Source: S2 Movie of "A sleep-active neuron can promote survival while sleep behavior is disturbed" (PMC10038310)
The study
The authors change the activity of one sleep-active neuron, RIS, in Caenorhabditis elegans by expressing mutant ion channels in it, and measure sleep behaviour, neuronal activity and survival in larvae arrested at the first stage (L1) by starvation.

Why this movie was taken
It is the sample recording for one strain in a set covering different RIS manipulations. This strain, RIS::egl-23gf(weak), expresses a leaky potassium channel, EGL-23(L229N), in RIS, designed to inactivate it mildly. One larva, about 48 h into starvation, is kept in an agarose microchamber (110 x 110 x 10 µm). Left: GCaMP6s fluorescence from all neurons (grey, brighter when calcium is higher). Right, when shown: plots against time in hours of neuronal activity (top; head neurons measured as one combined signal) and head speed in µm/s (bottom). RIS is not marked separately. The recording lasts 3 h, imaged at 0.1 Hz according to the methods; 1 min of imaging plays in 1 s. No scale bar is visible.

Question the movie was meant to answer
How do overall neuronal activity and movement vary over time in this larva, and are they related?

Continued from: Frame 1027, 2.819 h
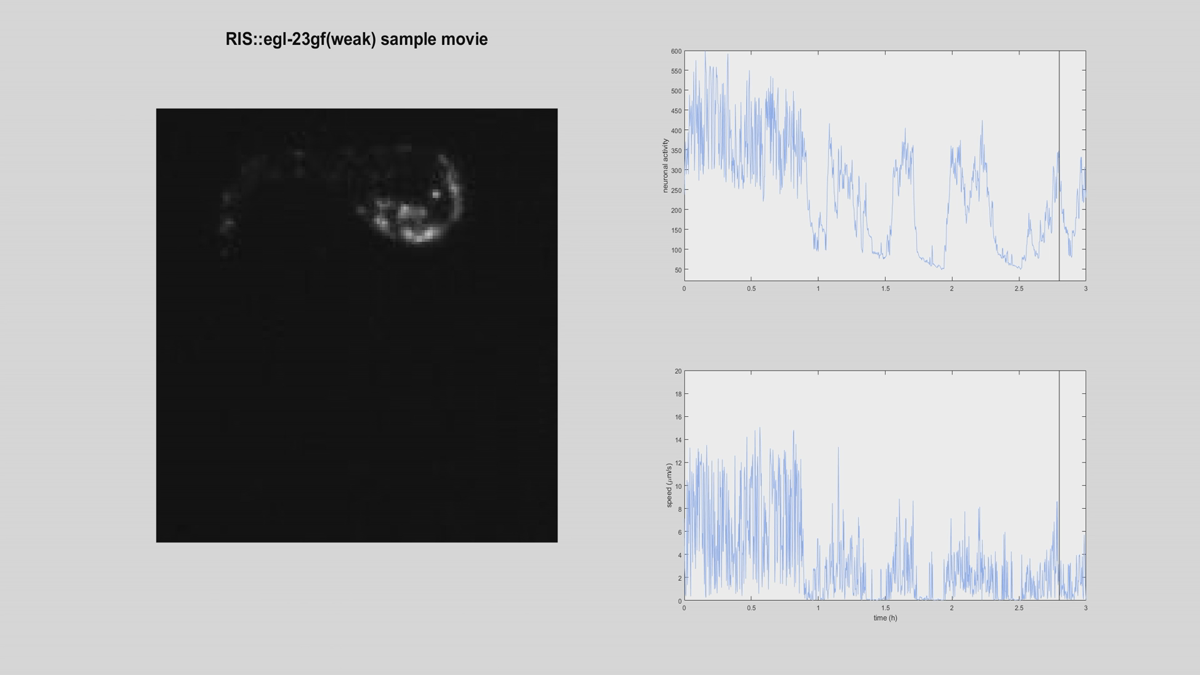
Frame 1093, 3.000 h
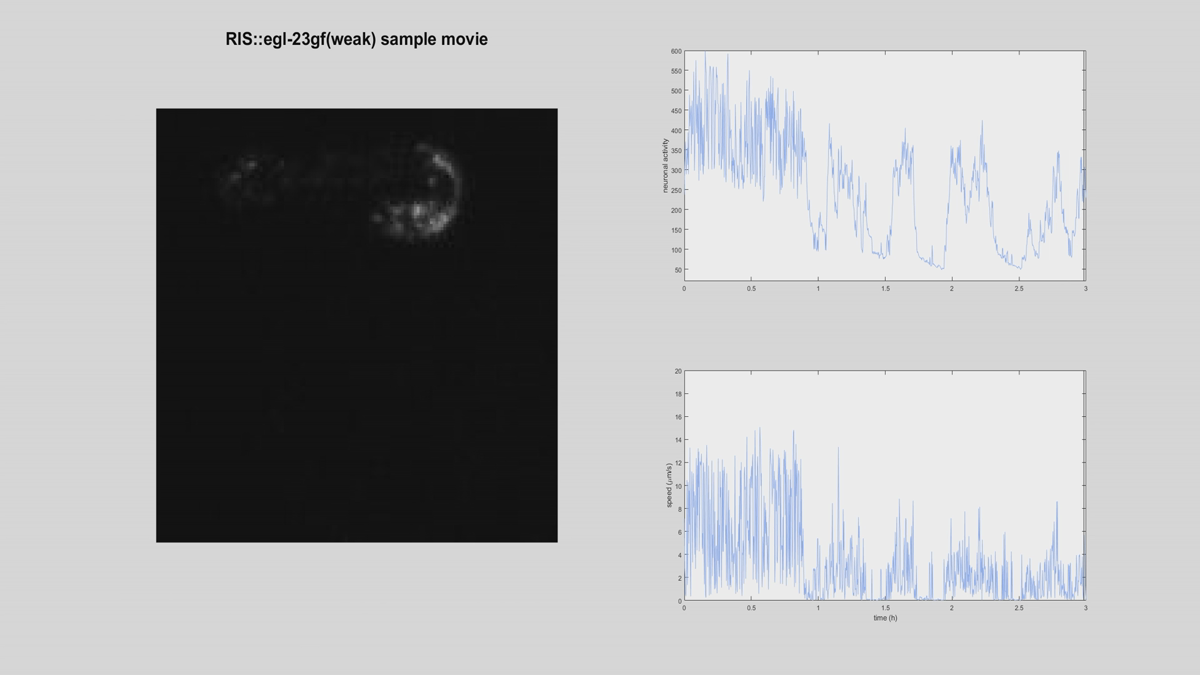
The larva slips into a brief, fifth quiet spell and rouses again as the recording ends. Its head advances from the curl into a fold beside the body and stays there for about five minutes with only small withdrawals, as head GCaMP6s dims, pooled calcium falls from about 350 to near 85 and speed stays low. The larva then withdraws into almost its earlier curl, folds again, and unfolds farther back along the wall, probably by reversing. In the matching curl its head neurons are about half as bright as before, so the fall isn't just orientation. Movement resumes while calcium is still only about 100-150, a few minutes before full calcium recovery. Calcium then reaches roughly 330, and the head curls once more.

The preceding arousal thus lasted only minutes. Unstable arousal and short quiescence could reflect weakened RIS, or ordinary cycling. Across the 3 h, activity and movement covary as states, with looser timing at transitions. One larva without an RIS signal cannot show what the channel changed.

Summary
In other work, the interneuron RIS depolarizes at sleep onset and releases FLP-11 peptides that quieten the nervous system and stop movement [PMC4805538], and arrested first-stage larvae show such sleep with dampened head-neuron calcium [PMC6264389]. Here a leaky potassium channel should weaken that brake mildly. By the plot clock, the starved larva was awake until about 0.9 h, lapping and turning along the chamber walls. Its pooled head calcium fluctuated at about 220-600, and head speed repeatedly reached 10-15 µm/s. Its nervous system then switched within minutes into a quiet state and afterwards alternated between states, spending roughly half its time quiet. Calcium troughs came near 1.0, 1.4-1.5, 1.75-1.95, 2.35-2.5 and 2.9 h, with partial recoveries to about 350-425 between them. In the three deeper bouts, head, cord and tail neurons dimmed together and the larva held nearly one posture for about 10-13 minutes. Because it roused each time, these are reversible, sleep-like silences. Residual RIS output may produce them, but RIS's own activity was never identified.

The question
The movie answers clearly for this one larva at the level of states: activity and movement vary together. High calcium accompanies vigorous crawling (frames at 0.379 and 0.734 h, with the traces before 0.9 h), and the troughs accompany little or no movement (held postures sampled between 1.302 and 2.440 h). Over the whole recording head brightness and head displacement correlate well (rank correlation about 0.7), but within the first 0.9 h they do not (about -0.1), so the link is between states and not moment to moment. Low speeds during wakefulness need not be pauses, since with images 10 s apart a fast larva can go out and come back, and some speed spikes in the troughs occur while the head visibly stays put. Whether one drives the other is only partly addressed. The effect of the channel cannot be settled from one larva. In the companion sample recordings, a wild-type larva cycles through similar silences from the start, never staying active as long as 0.9 h, whereas the RIS::egl-23gf(strong) and RIS::twk-18gf larvae show no sustained silence. The weak channel thus seems to leave the ability to fall silent largely intact.

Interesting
1. Movement and calcium separate at some transitions. The head stopped while calcium was still high near 0.9 h, both collapsed almost together near 1.7 h, calcium fell while the larva still shifted near 2.3 h, and movement preceded full recovery after 2.6 and 2.9 h. On average calcium followed movement by no more than about 40 s. Locomotor circuits may be gated separately from the wider network. Moderately sure; test by cross-correlation across many larvae, with muscle paralysis to remove movement feedback.

2. After 0.9 h the troughs recur about every 0.4-0.6 h, somewhat slower than in the wild-type sample (about 0.25-0.45 h). This could be a sleep-wake oscillator, slowed by weaker RIS, or chance. Unsure, with only five bouts; test with longer recordings, comparing wild type, graded RIS manipulations and *flp-11* mutants.

3. Waking speed after the first bout rarely approached its earlier level, although calcium often reached 350 or more. Motor drive may fall through energy saving or fatigue, or the first 0.9 h may be an arousal caused by the start of imaging, since blue light wakes arrested larvae in other work [PMC6264389]; the wild-type sample shows no such start. The drop is clear but its cause is not; bleaching cannot explain lower speed. Test with dimmer or delayed illumination, and by tracking movement with motor neuron calcium.

